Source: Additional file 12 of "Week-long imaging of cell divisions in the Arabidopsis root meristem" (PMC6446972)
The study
The authors grow Arabidopsis thaliana seedlings on a confocal stage, the root held between a coverslip and an agar block, track the tip automatically for days, and measure the time between divisions of individual cells in and near the root stem cell niche.

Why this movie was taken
It is an example of following one initial, a cell in direct contact with the quiescent centre (QC); here a cortical initial, marked by an arrowhead. The line carries 35S::H2B-mRFP1 (red, nuclei) and pWOX5::GFP(ER) (QC; green recoloured cyan). One panel, root tip to the left; lines at the start label endodermis (endo), cortex (cort), epidermis (epi) and lateral root cap (LRC). Confocal stacks were taken about every 13 min with a 20x objective and drift-corrected; the clock runs from 0 to 78 hours. No scale bar. The paper does not say which of its films this comes from; its main films were made in the dark.

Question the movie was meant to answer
What is the division behaviour of the marked cortical initial over several days, at what times does anything happen, and where are the resulting cells relative to the QC?

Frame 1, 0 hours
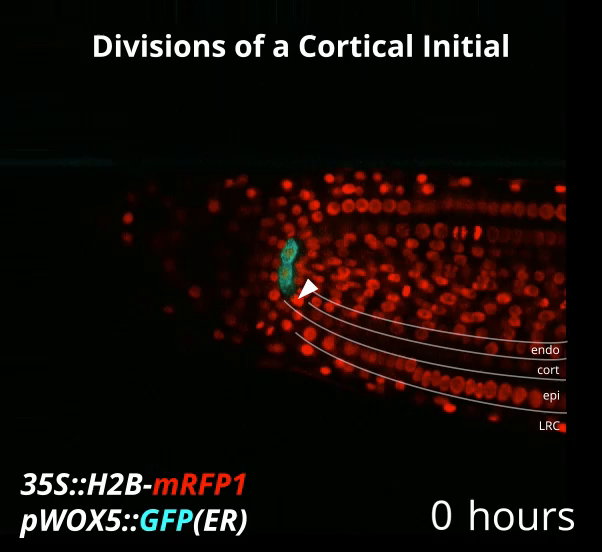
The root meristem renews itself from initials packed around the quiescent centre (QC), a few rarely dividing cells that, as ablation work showed, hold their neighbours undifferentiated by short-range signals (reviewed in PMC10685261). A cortical initial, usually treated as a shared cortex/endodermis initial, normally divides transversely: the daughter touching the QC stays an initial, while the other is displaced shootward. That daughter classically then divides lengthwise, under SHORT-ROOT and SCARECROW, to found the endodermis and cortex files. Farther shootward, transverse divisions amplify each file. The movie asks how often this slow upstream step occurs, and which product keeps QC contact.

At the start the niche is intact. The WOX5 reporter fills the ER of two adjoining QC cells in this section, leaving their H2B-marked nuclei visible inside. The marked initial lies against the flank of the QC where the ground-tissue files converge. Its nucleus is compact and evenly bright with no resolvable plate, so its stage is open: interphase, G2 and the start of mitosis are all possible, and H2B alone cannot separate them. Division is already under way elsewhere: in the file beneath the epidermis on the opposite flank, probably cortex, one cell has paired chromatin plates typical of anaphase, and its neighbour a single condensed plate, probably metaphase. Both lie across the root axis, so these divisions will lengthen the file.

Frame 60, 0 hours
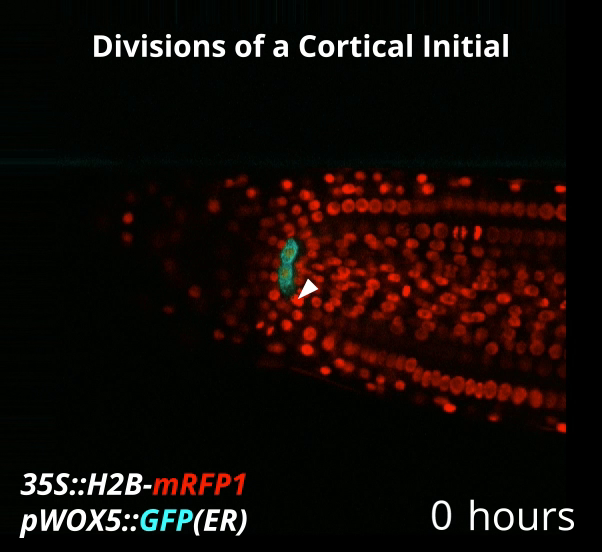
The root has not moved on: this is the same instant held on screen while the tissue labels are removed. The two mitotic cells in the probable cortex file are the evidence, because their anaphase plates are no farther apart and the neighbouring metaphase plate has not split. Plant anaphase normally takes only minutes, so even one 13-minute step between stacks should have altered them. The marked initial's unchanged nucleus and its contact with the QC flank therefore say nothing yet about its stage or cycle length; timing starts when the clock advances.

With the guide lines gone, the ground tissue on the marked side shows only a few, mostly faint nuclei between the stele and the well-filled epidermal file. Those cells are probably present but with their nuclei partly outside this optical section, so an initial's shootward daughter could be harder to follow than the daughter at the QC.

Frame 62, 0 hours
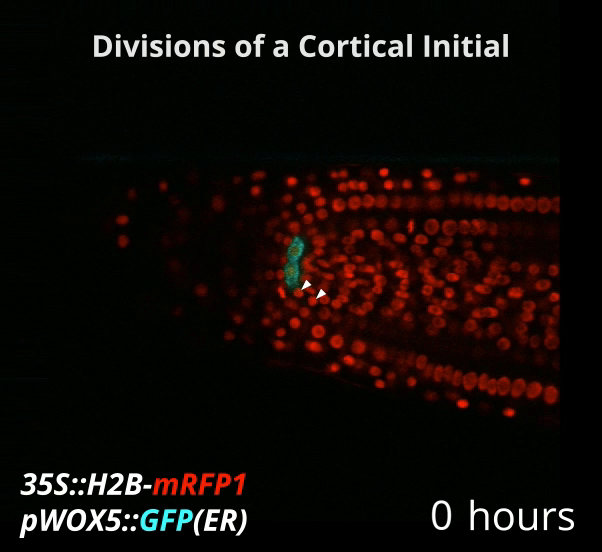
The marked cortical initial divides almost at once, by the first new stack about a quarter of an hour in, giving one daughter against the QC flank and another displaced shootward along the ground-tissue file. Two closely spaced, flattened nuclei replace its single nucleus, then become rounder and farther apart by the following stack, as expected of daughters leaving telophase. Their alignment implies a transverse division, although the new wall is unlabelled. Because so little time separates the single nucleus from the pair, the compact, bright nucleus at the start was probably already in, or about to enter, mitosis. This division starts the clock for both daughters but gives no cycle length yet, because the mother's birth was not seen.

In the opposite probable cortex file, the earlier anaphase and metaphase cells have produced small, round daughter nuclei, while a cell nearer the tip now has a metaphase-like plate. Both WOX5-marked cells remain undivided. The QC-touching daughter has no evident WOX5 signal, so contact with the QC, not reporter expression, is what identifies it as the likely remaining initial.

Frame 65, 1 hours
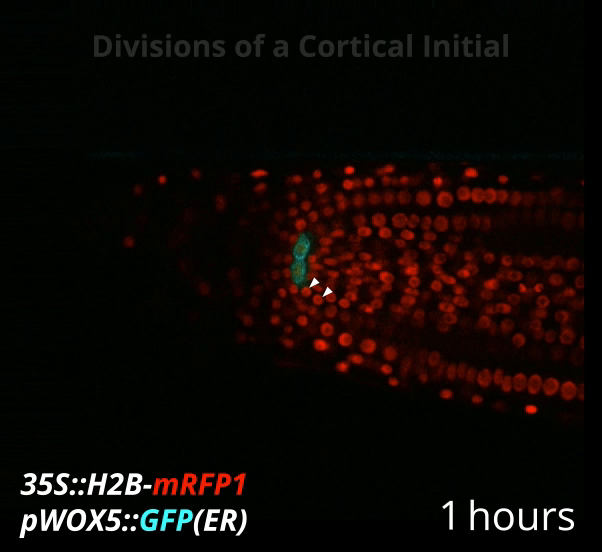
The marked initial's two daughters have settled into interphase, one still against the QC flank and the other one cell shootward. Each keeps a single round nucleus with no chromatin figure, and their spacing barely changes, as expected early in a new cycle. Neither shows WOX5 signal, and both QC cells remain undivided.

The surrounding meristem shows how briefly mitosis occupies a cell. In the opposite probable cortex file, the metaphase plate splits into two chromatin masses by the next stack, and these are small, rounding daughter nuclei soon afterwards. At the edge of the stele, a few cells shootward of the marked pair, a compact plate forms and persists across two stacks. Just rootward of the marked pair, a bright, slanted figure gives way to two rounder nuclei, probably a neighbouring epidermis/lateral root cap initial completing division. Since mitosis takes well under an hour here, the interval before either daughter divides again will mostly reflect interphase length.

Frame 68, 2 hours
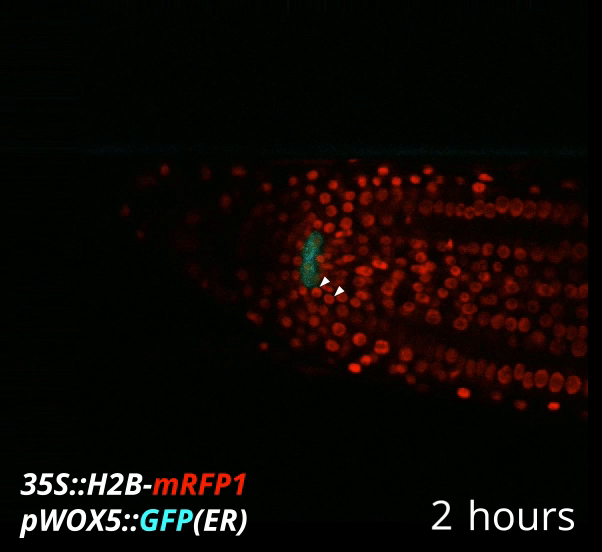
The two daughters of the cortical initial are still in early interphase, the stage that should fill most of their cycle. Each keeps one round, uncondensed nucleus, one against the QC flank and the other one cell shootward, with the same spacing. Neither shows evident WOX5 signal, and the QC still reads as two undivided cells. Their nuclei stand out less and the file nuclei change together midway, so the optical plane has probably shifted; new or missing nuclei there are not divisions.

Proliferation continues around them. The plate at the stele's edge, a few cells shootward of the pair, separates along the root axis, adding a cell to its file. In the outer layer on the opposite flank, probably lateral root cap, one condensed nucleus becomes a close pair that then separates along the root axis. On the marked side, a large epidermal or root cap nucleus has turned coarse and banded, probably entering mitosis. The daughters' quiet therefore looks like their own cycle timing rather than a general arrest caused by imaging.

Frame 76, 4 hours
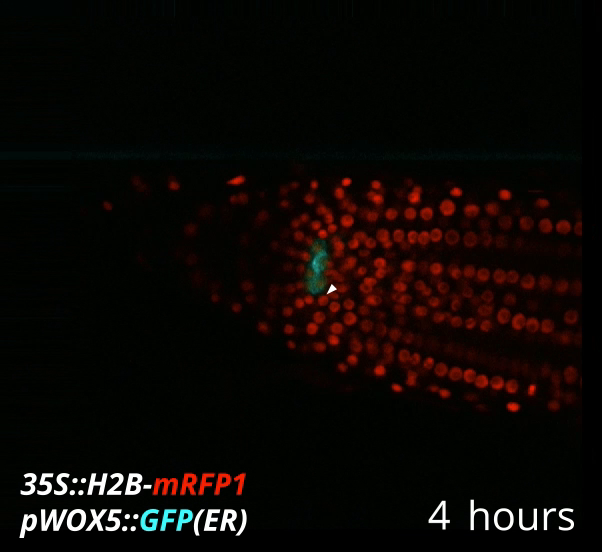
The daughter touching the QC remains in interphase, with one round, uncondensed nucleus against the QC flank and no WOX5 signal. Only this cell is still marked, so it is now the one followed as the initial. The loss of the second arrowhead is a tracking choice, not evidence that its shootward sister died or divided; a nucleus still lies in about the expected place. The QC shows no division.

Cells that have left the niche keep lengthening their files. On the opposite flank, two neighbouring ground-tissue cells are in anaphase together, possibly because they share a recent ancestor. On the marked side, the coarse, banded nucleus resolves into two plates, supporting the earlier prophase reading. A cell at the stele's edge there goes from metaphase plate to paired chromatin masses by the next stack. Epidermal divisions follow, all across the root axis. The focal plane shifts again, so the larger-looking file nuclei do not show growth.

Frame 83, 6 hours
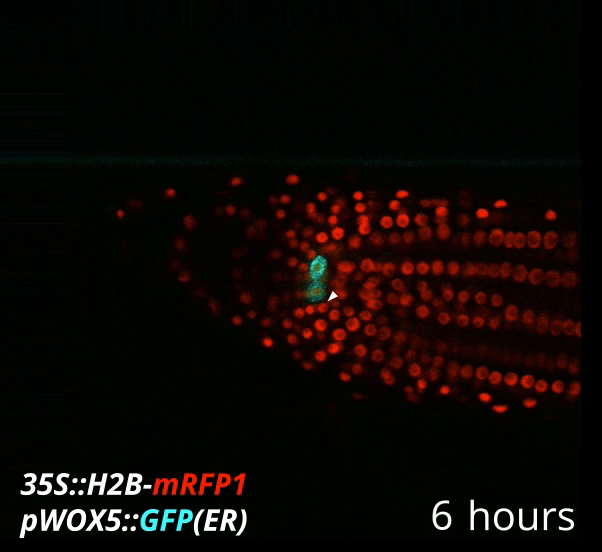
The QC-touching daughter stays in interphase, so its cycle has now lasted more than five hours without another division. Its single small, round nucleus keeps its place against the QC flank beside the same rootward neighbours, with no condensed plate or paired figure. The next nucleus shootward, probably its sister, also stays single, so the displaced daughter has shown no lengthwise division. A slow G1 is a likely reason, but H2B cannot reveal whether either cell has begun replicating its DNA.

The QC also remains two undivided cells. WOX5-driven ER signal now outlines both nuclei more clearly, but the accompanying change across the files points to a shifted optical plane rather than stronger expression.

Division continues in the meristem: on the marked side, a plate in the outer, probably epidermal, file appears to give way to two nuclei along the root axis. This argues against a general stop in proliferation.

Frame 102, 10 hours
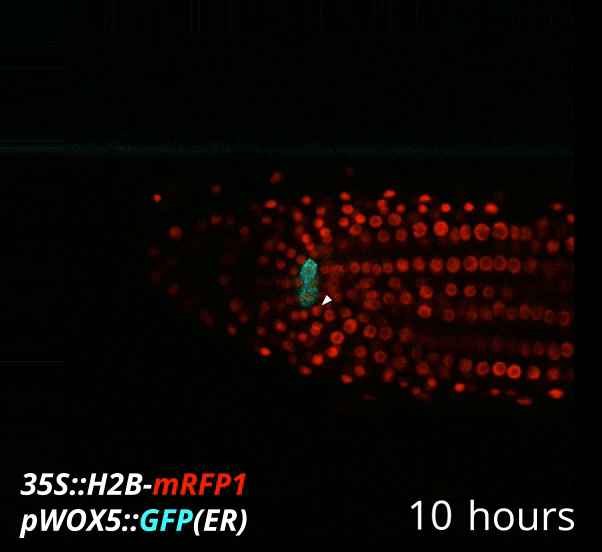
The QC-touching daughter is still in interphase, now about nine hours or more after its birth. It keeps one small, uncondensed nucleus against the QC flank, and no mitotic figure or nuclear pair appears beside it. The next nucleus shootward, probably its sister, also stays single, so there is no sign of the lengthwise division that would separate endodermis from cortex.

Nearby cells keep dividing, including another initial. In the inner file aligned with the opposite QC cell, probably stele or its border, a plate just behind the first cell gives way to two nuclei soon after 6 hours. At 8 hours the first cell itself, next to that QC cell, forms a plate across the root axis and leaves small nuclei along the file, and a cell farther shootward divides straight after. Near 8 to 9 hours a cell just outside the marked initial, probably an epidermis/lateral root cap initial, divides the other way: its two nuclei lie side by side across the root, which adds a layer rather than length. QC contact therefore does not impose one common cycle; the marked initial has its own slower one, plausibly a prolonged G1.

The QC still reads as two undivided cells; its patchier WOX5 signal at the end coincides with a noisier, shifted image, not clear loss of expression.

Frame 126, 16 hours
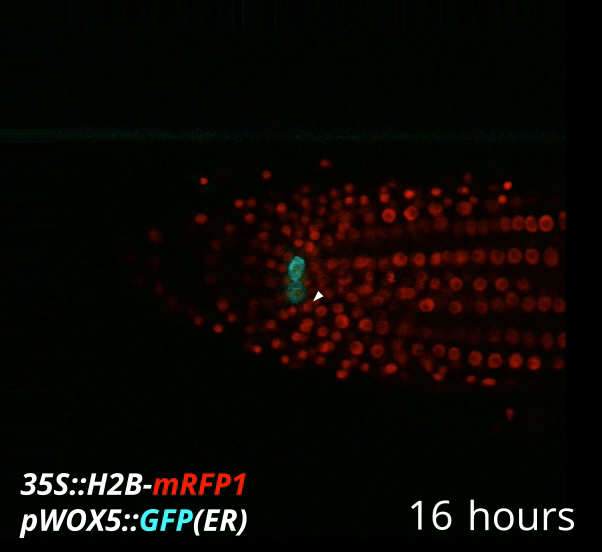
The QC-touching daughter of the cortical initial remains in interphase, so its cycle now exceeds about 15 hours. It keeps a single, rather dim nucleus against the QC flank, and no additional nucleus appears between it and the next ground-tissue cell shootward. That neighbour, probably its sister, also shows no lengthwise division. A prolonged G1 still fits, but H2B cannot show it.

Other cells keep cycling. Near 11 hours, cells in the epidermal/root cap region beside the niche on the marked side show bright paired chromatin masses, consistent with anaphase or telophase; by 12 hours rounder nuclei have replaced them. Near 13 hours a stele cell carries a compact plate across the root axis, probably metaphase, gone an hour later.

The QC remains two undivided, WOX5-expressing cells, so the earlier patchy signal was not lasting loss of expression. From about 13 hours, a few nuclei lie outside the marked flank, probably in lateral root cap cells peeling away.

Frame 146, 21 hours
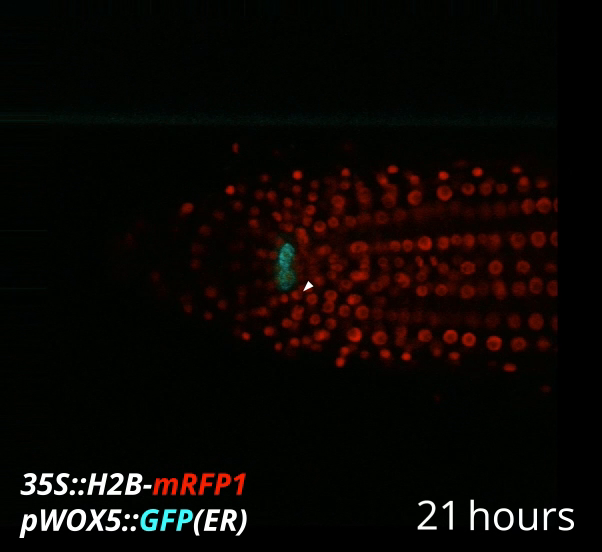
The QC-touching cortical daughter is still in interphase, stretching its cycle past about 20 hours. Its single, dim nucleus keeps its place against the QC flank with no plate or pair, and the next nucleus shootward, probably its sister, also remains single. The QC still reads as two undivided WOX5-expressing cells.

Cells beyond the niche keep lengthening their files. On the marked side, a conspicuously large stele or stele-border nucleus, probably in G2 or prophase at 16–17 hours, forms a plate and then two small chromatin masses at 18 hours and two round nuclei by 19. In the corresponding inner file opposite, parallel anaphase plates at 19 hours become two round nuclei by 20. An epidermal cell on the opposite flank divides at 18 hours, and a stele cell shows paired plates at 21. Even close to the marked cell, a large nucleus in the adjoining outer file, about two cells away, condenses at 18 hours and gives two daughters by 19. Active cycling thus lies within a cell or two of the slow initial, though that cell belongs to a different file.

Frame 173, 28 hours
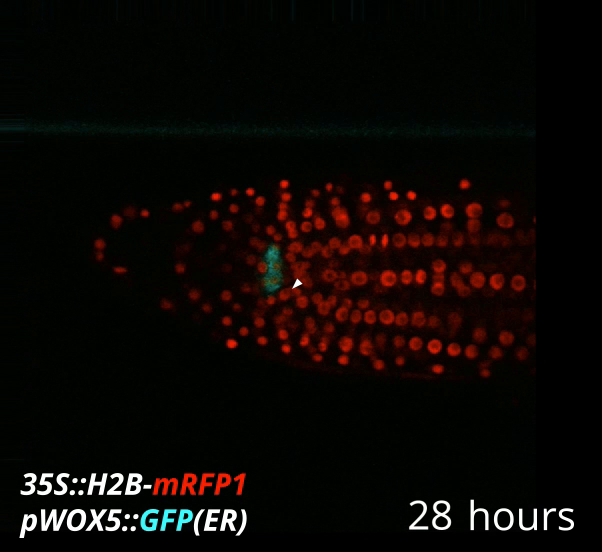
The QC-touching cortical daughter remains in interphase, extending its cycle beyond about 27 hours. Its small nucleus keeps its place against the QC flank with no plate, and its probable sister also stays single, so the niche position is still held by a single undivided cell. A long G1 remains the likely explanation.

Division now occurs immediately beyond them. At 27 hours the nucleus just shootward of the sister condenses and separates into two plates along the root axis, leaving two small nuclei that flank a larger, undivided nucleus overlapping them from another file or depth. Transverse division therefore resumes about two cells from the QC while the two nearest cells wait.

Elsewhere, stele chromatin separates at 23 hours, and both epidermal flanks and the opposite inner file show mitoses around 25 hours. On the marked side, paired compact masses at 26 hours suggest a transverse division in the ground tissue, several cells from the QC. One nucleus in a file I read as stele is conspicuously large from about 23 to 26 hours, probably in G2, then forms parallel plates at 27 and two round nuclei by 28. The opposite inner file is again in anaphase at 28.

The fuller ground-tissue file and broader WOX5 signal at the end accompany a changed optical plane, so neither demonstrates new cells or QC division.

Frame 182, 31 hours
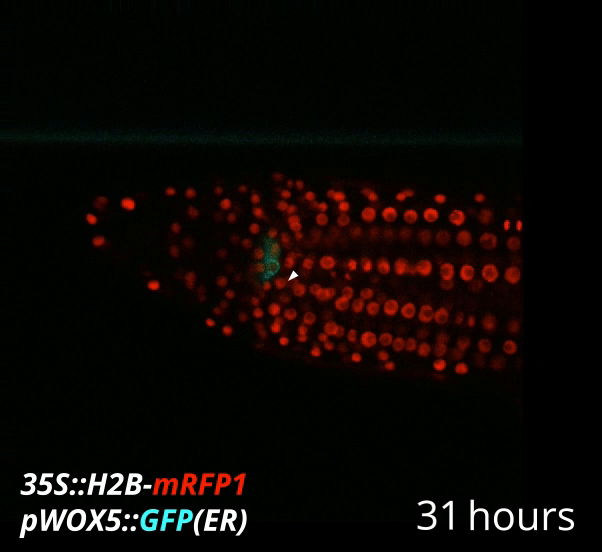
The QC-touching cortical daughter remains in interphase, taking its cycle to about 30 hours without division. It keeps one small, uncondensed nucleus against the QC flank, with no plate or new pair, and still fits a prolonged G1.

Two other cells close to the QC do divide, so proximity to the QC does not by itself block mitosis. At 29 hours a cell on the opposite flank, probably a ground-tissue or stele-border initial or its near daughter, has paired plates that are gone by the next stack. At 30 hours a cell just shootward of the QC, probably a stele initial, forms a plate across the root axis, replaced within the hour by two nuclei along its file. Each initial thus appears to keep its own timing.

Farther shootward, stele and marked-side epidermal cells reach anaphase at 30 hours, and files on both flanks contain further pairs at 31. The QC shows no convincing division; its altered WOX5 outline accompanies a shifted optical plane.

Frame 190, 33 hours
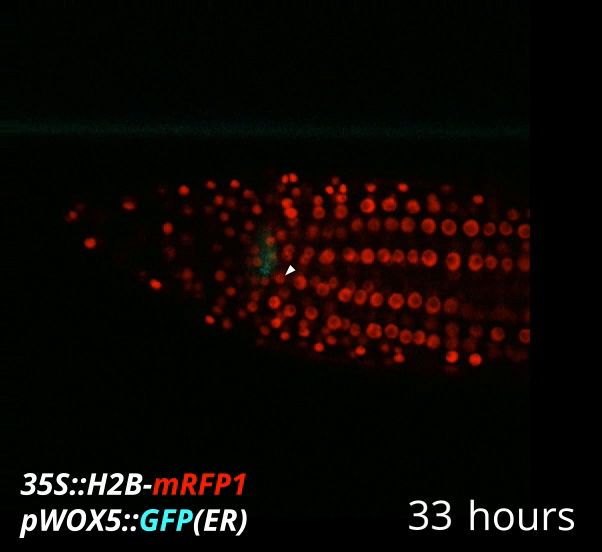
The QC-touching cortical daughter stays in interphase, so its cycle now exceeds about 32 hours. It keeps one small, dim nucleus beside the QC, with no plate or new pair. The next nucleus shootward, probably its sister, is also single but noticeably larger; it may be further through its cycle, though H2B and one optical section cannot establish that.

Farther from the QC, cells keep amplifying their files. In the opposite inner file, paired plates late in hour 31 become two round nuclei during hour 32. In the file along the stele or its border, a metaphase plate separates by the next stack, and a second cell nearer the QC then forms a plate and leaves two small nuclei. These successive mitoses indicate that file neighbours need not divide together. An outer cell on the marked flank also forms a brief plate.

The QC's weaker, diffuse WOX5 signal accompanies a focal shift, and does not establish reduced expression or QC division.

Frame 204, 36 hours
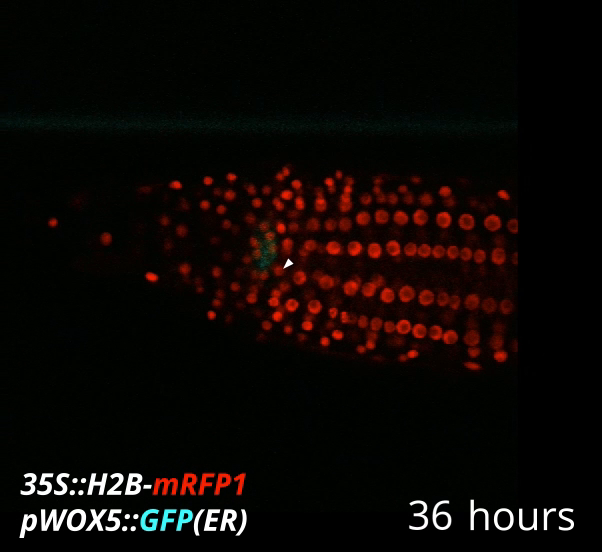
The QC-touching cortical daughter is still in interphase, so its cycle now exceeds about 35 hours. Its small nucleus keeps its place against the QC flank with no plate or pair, and the next nucleus shootward, probably its sister, also remains single and large.

A cell much farther along what appears to be the same ground-tissue file does divide: about nine cells from the QC, a plate across the axis splits at 35 hours and gives two small nuclei by 36. The cells between it and the sister stay single over these few hours, so this interval shows amplification well away from the niche but not where the change in rate lies.

In the inner file along the stele or its border, one cell's condensed figure at 34 hours soon becomes two nuclei; its larger, ragged-looking shootward neighbour, probably in prophase, follows by 35. Two neighbouring cells in the opposite outer file, probably epidermis, reach anaphase together at 35, so neighbours can be synchronous or staggered. The marked-side outer file divides at 33–34 hours and again, nearer the QC, at 36.

The QC remains WOX5-positive without convincing division.

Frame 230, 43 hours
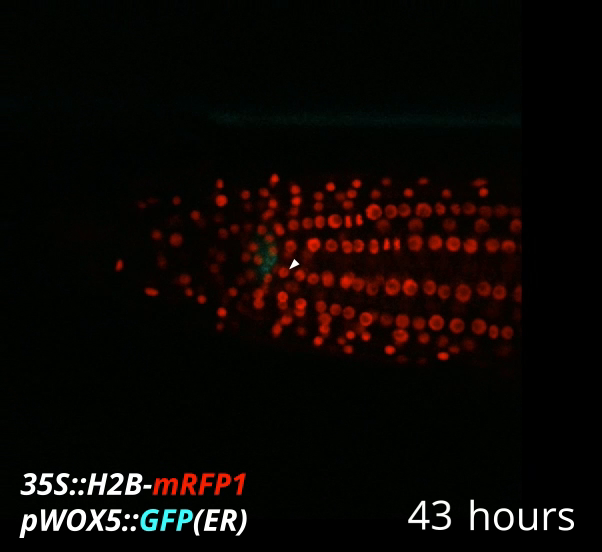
The shootward sister of the marked cell divides at 40 hours, ending a cycle of about 40 hours, while the QC-touching daughter stays in interphase beyond 42. The sister's enlarged nucleus is replaced by two chromatin plates separated along the file, which round up into two small nuclei over the next half hour. This supports the earlier suggestion that the sister was further through its cycle. The cell was unmarked, but it stayed the next nucleus in line from stack to stack, so its identity is probable. Plates lying across the axis make the division transverse, amplifying the file rather than splitting cortex from endodermis. Leaving QC contact may let the sister cycle faster, but one pair cannot show cause.

The nucleus overlapping the next position shootward also condenses at 38 hours and appears to divide; because nuclei from two files or depths are superimposed there, lineage beyond the sister's daughters is uncertain from this point. Farther along, cells form plates at 38 and 39 hours, and one about six cells from the QC divides at 41. In the opposite inner file, one cell is in anaphase and its shootward neighbour at metaphase at 42; by 43 both have round daughter nuclei and the next cell shootward is in anaphase, a staggered sequence along neighbours. The QC remains WOX5-positive without convincing division.

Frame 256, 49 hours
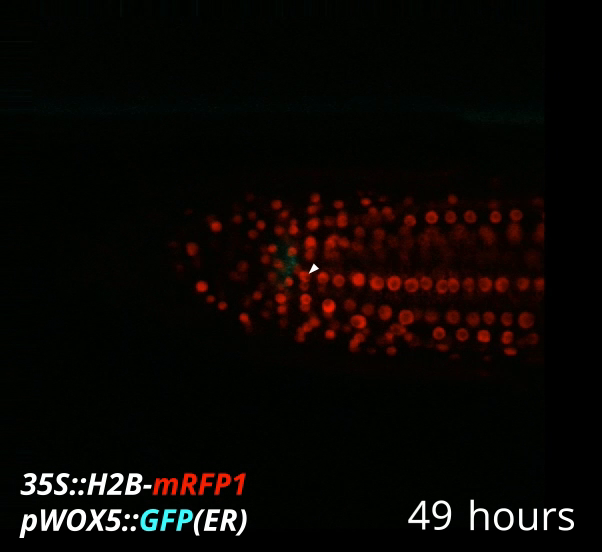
The marked cortical initial is still in interphase at 49 hours, more than 48 hours after its birth. Its single nucleus keeps QC contact, with no plate or pair. The sister's two daughters keep their order behind it and have not divided again, so leaving the QC has not made them cycle at once.

A cell lying right beside the initial does divide. The nucleus tucked against the outer side of the marked cell and its neighbour forms a plate at 45 hours, splits along the root axis by the next stack, and leaves one daughter beside the initial and the other one cell shootward. It is probably a neighbouring initial or its near relative, so slow cycling is not uniform even among touching cells.

On the opposite flank, a large nucleus in the inner file, about two cells from the QC, forms a plate at 46 hours and two daughters by 47, another sign of proliferation just outside QC contact. In the outer file there, the large neighbour of the cell in anaphase at 43 hours forms a plate at 45 and two nuclei soon after, again staggered. Far along the marked file, plates at 48 hours give way to close pairs by 49.

The opposite inner file fades and WOX5 signal weakens with a focal shift, so neither shows cell loss or reduced expression.

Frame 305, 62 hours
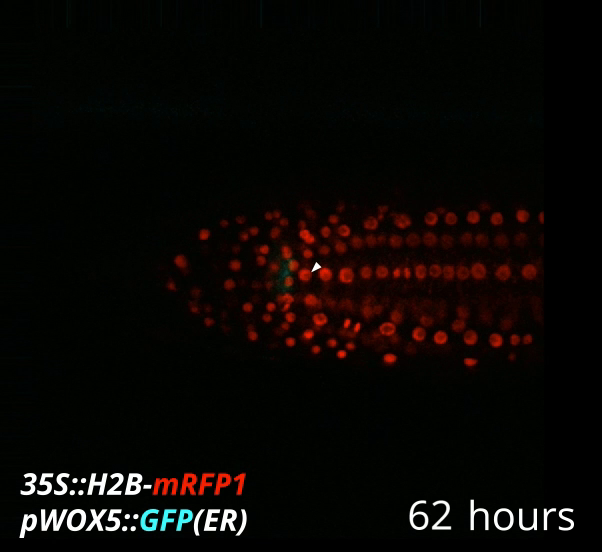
The marked cortical initial has still not divided by 62 hours, over 61 hours after its birth. Its nucleus stays single in every stack, and the sister's two daughters still follow it shootward. These have stayed single for about 22 hours, so they too cycle slowly. All three nuclei look larger at the end; they may be approaching G2, though a focal shift could contribute.

Division resumes sharply just beyond them. Counting the initial as one, cell seven reaches anaphase at 56 hours, cell four at 59, cell six at 60 and cell five at 62. The divisions are transverse and clustered within about five hours but out of spatial order, more like relatives with similar cycle timing than a wave leaving the QC.

The neighbouring file on the marked side behaves alike: at 55 hours its second cell, with a large nucleus, forms a plate and divides along the axis, while the cell rootward of it stays single. This suggests that cells one step from the QC commonly divide before those touching it, although that file's exact contact is not shown. Outer files also show paired plates, on the marked side at 51 and 62 hours and opposite at 55. The QC remains WOX5-positive without convincing division.

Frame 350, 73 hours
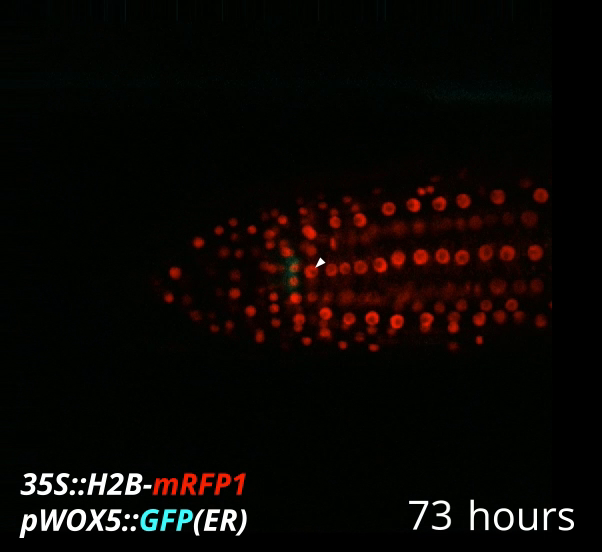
The two sister-daughters just shootward of the marked initial both divide, while the initial stays in interphase beyond 72 hours after its birth. The farther one, third in the file, reaches anaphase at 63 hours, about 23 hours after its own birth. The one next to the initial keeps a large, bright nucleus until just before 70 hours, then forms a plate and splits, after about 30 hours. Both were enlarged at 62 hours, which supports the earlier suggestion that they were approaching G2.

Both sets of plates lie across the root axis and the new nuclei lie along the file, so these divisions are transverse, and the initial's displaced sister has now probably produced four cells without a visible lengthwise division. Within this lineage the cell nearer the QC waits longer at each step. Short-range QC signals that restrain cycling could explain this, but one lineage cannot separate position from inherited timing.

In the neighbouring file on the marked side, a small plate appears beside the QC at 66 hours, so another initial has probably divided while the marked one waits. An outer cell on the marked side shows a metaphase-like plate at 64 hours. The QC remains WOX5-positive without convincing division.

